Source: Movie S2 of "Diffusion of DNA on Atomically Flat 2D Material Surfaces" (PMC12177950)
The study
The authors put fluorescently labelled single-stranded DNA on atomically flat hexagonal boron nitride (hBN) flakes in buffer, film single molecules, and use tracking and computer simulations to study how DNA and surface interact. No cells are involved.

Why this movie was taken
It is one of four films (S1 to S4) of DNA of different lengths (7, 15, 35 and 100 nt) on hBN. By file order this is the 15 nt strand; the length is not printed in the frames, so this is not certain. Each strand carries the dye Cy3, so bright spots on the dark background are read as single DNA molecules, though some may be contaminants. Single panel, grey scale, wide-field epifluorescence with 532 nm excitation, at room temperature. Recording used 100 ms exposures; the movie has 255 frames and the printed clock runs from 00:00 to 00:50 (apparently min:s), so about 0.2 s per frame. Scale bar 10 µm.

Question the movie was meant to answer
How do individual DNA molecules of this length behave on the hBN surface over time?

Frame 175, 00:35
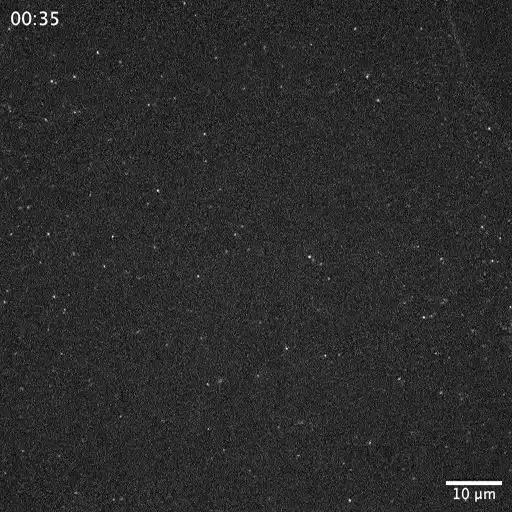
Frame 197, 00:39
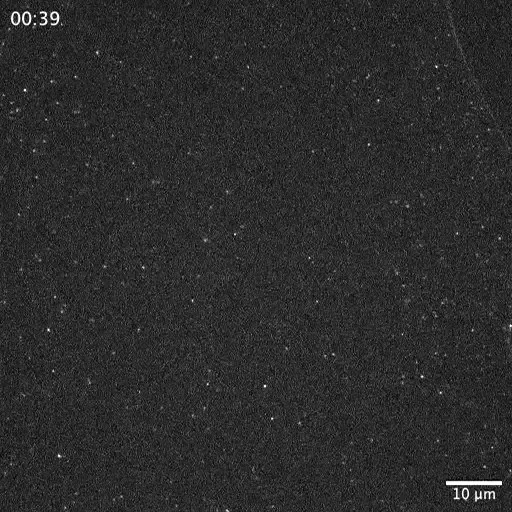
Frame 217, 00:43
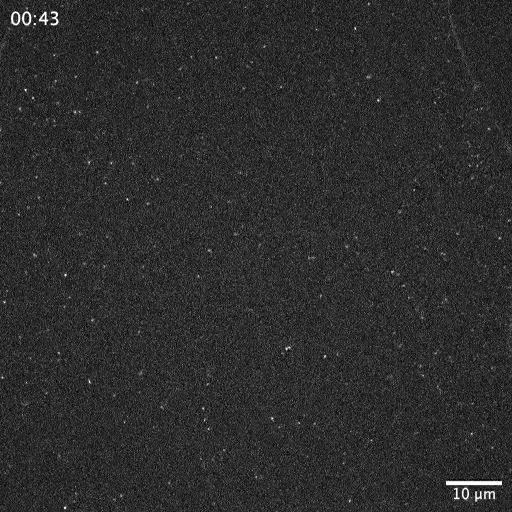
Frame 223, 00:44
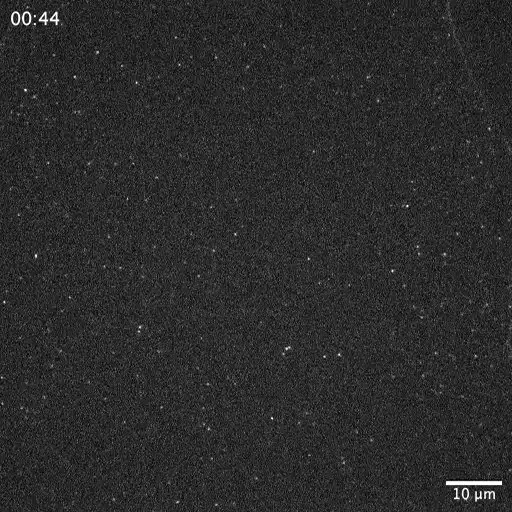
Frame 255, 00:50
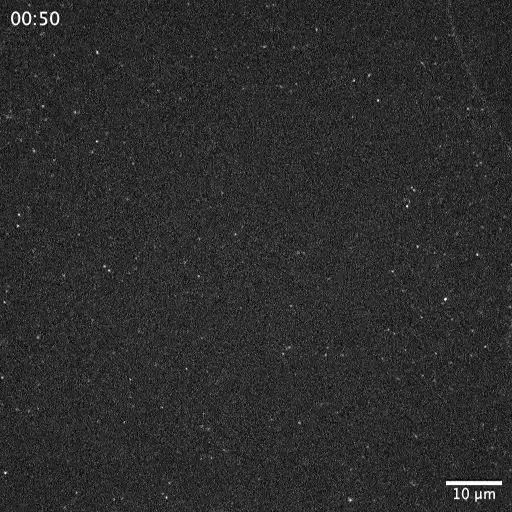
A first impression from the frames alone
One strand covers far more ground along its guide than the typical mobility allows. The notes follow one strand for roughly 10 µm along one line from about 00:35 to 00:49, mostly in one direction with small reversals. With the rough mobility in the summary (0.08 µm²/s), one-dimensional diffusion for 14 s gives a root-mean-square displacement of only about 1.5 µm, so this run is several times too long. Possible explanations are a much faster class of strands on smooth guides, a tilted energy landscape along a step, Lévy-like flights between traps, or an identity swap between strands. Selection of the most striking run and the omission of the fastest strands from the average weaken the contrast.

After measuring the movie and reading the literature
Long DNA run along a surface line
One DNA strand (probably 15 bases) really slides at least 8 micrometres along a line in 12 seconds, far beyond the average mobility; a temporary fast state plus picking the most extreme case is the likeliest reason, but a second similar run in the same film leaves some persistence in direction possible.

What could not be settled comes first. No topography of this flake or raw 0.1 s data was available, so that the line is an atomic step is inferred, and why it is fast is untested. The direction tests disagree with one another.

What is seen is secure. One spot runs along an oblique line from frame 183 to 247 and then parks: 10.0 µm in 12.8 s. The first 1.8 µm hangs on a doubtful hop between frames 184 and 185, where the linker breaks. Without it the run is 8.0 µm in 12.4 s. The bright spot it appears to cross is 1.1 µm off the line.

The film average is the wrong yardstick, because it mixes parked and moving strands. Over 634 tracks the median one-dimensional mobility is 0.03 µm²/s but the top 5% exceed 0.28; this strand has 0.32. The track leading into the run was nearly still (0.011), then went backwards at 0.34. The paper's stop-and-go trapping, with 15-base trap times reaching tens of seconds (Fig S6), gives such switching without a new kind of molecule.

Is the run directed? Alone it looks so: random step signs match it 7 times in 10,000, or 3 in 100 if its backward part is kept. Chosen as the most extreme of 87 mobile tracks, its linked part has a family-wise chance of 0.11, and no common flow exists in 224 tracks. Steps are uncorrelated once the mean is removed.

Checking further weakened the pure-chance reading. A second strand on another line goes 10.3 µm leftward in 15.8 s with the same mobility (0.31), matched by random signs 3.5 times in 10,000, although its window was chosen by eye. With looser linking, 5 of 152 tracks in this film pass the 1% level against 1.5 expected, but another setting gives 3 of 215 against 2.1. The other three DNA lengths show no clear excess. I therefore put ordinary diffusion in a fast state, plus selection, at about 65%, and real persistence or a local tilt at about 20%.

The nearest paper is the source itself. It reports linear motion along steps and plots 16-base strands moving nearly 5 µm in 2.4 s on a ribbon whose average mobility is 0.039. What is left as new is two ~10 µm runs on natural lines of one flake, and the direction test. The claim reaches no further than that flake.

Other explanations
Persistent motion or a tilted landscape on some lines (about 20%). For: two of two ~10 µm runs look directed; 11 of 12 and 12 of 15 five-frame blocks go one way; mild excess with the looser linkers in this movie. Against: the track before the hop ran backwards on the same line; a neighbour on the guide goes the other way; paper-like linking shows no excess; 7, 35 and 100 nt show none at p<0.01 (7 nt 3 of 446 with 4.5 expected, 35 nt 0 of 42, 100 nt 0 of 24). The lower half of the guide was crossed only once, so a local tilt there is untested.

Identity swap at 184/185 (about 10% for the first 1.8 µm; under 5% for the rest). For: the hop is long and breaks the linker. Against: one spot vanishes as the other appears; only 5 long tracks start in the corridor in 255 frames; blur in 183, faint streak in 184. It would leave 8 µm standing.

Different molecule, such as a shortened strand or free dye (about 8%). Against: free Cy3 blurs at 100 ms (paper) while this spot is mostly sharp; the link to the parked spot depends on frame 184/185. A truncated strand is not excluded.

Lévy-like flights (about 3%): excess kurtosis 0.9 with one doubtful hop. Stage drift is excluded: neighbouring spots stay fixed.

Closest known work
PMC12177950 (source, opened): nearest. Same: ssDNA moving linearly along steps and a ribbon, two mobility states, trapping. Left as new: two ~10 µm runs on native lines of one flake, with per-strand spread and a direction test. PMC13195644 (opened, keyword passages only): ssDNA photophysics at hBN, citing defect-mediated diffusion; no guided runs in those passages. PMC6787186 (not opened; abstract opening): ssDNA stretching on graphene/hBN. PMC4894960 (not opened; abstract opening): non-Gaussian displacements of membrane receptors, a different system. My seven searches showed no other experiment tracking ssDNA along hBN lines.

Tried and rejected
First tracking locked onto a parked spot; redone masked. That version put frame 184 on a noise pixel (27.7; true 22.5), so 185-247 is quoted separately; its corridor clips at about -4.5 px, making perpendicular values unreliable there. The second run's first automatic track (D 0.78, correlation 0.39) locked onto a spot at (207,384); masked tracking replaces it. My earlier reading that no population excess exists rested on the tight linker alone; looser linkers weaken it. A 2D net-displacement ratio test showed no excess either: in the main movie 2.2% of 224 tracks above 3 (5% expected). MSD exponent above 1 and raw step correlation (blur and tracker smoothing raise it) were not used as proof. The run near (394,374) is not on one straight line and the 7 nt 'guide' at x about 20 is parked spots.

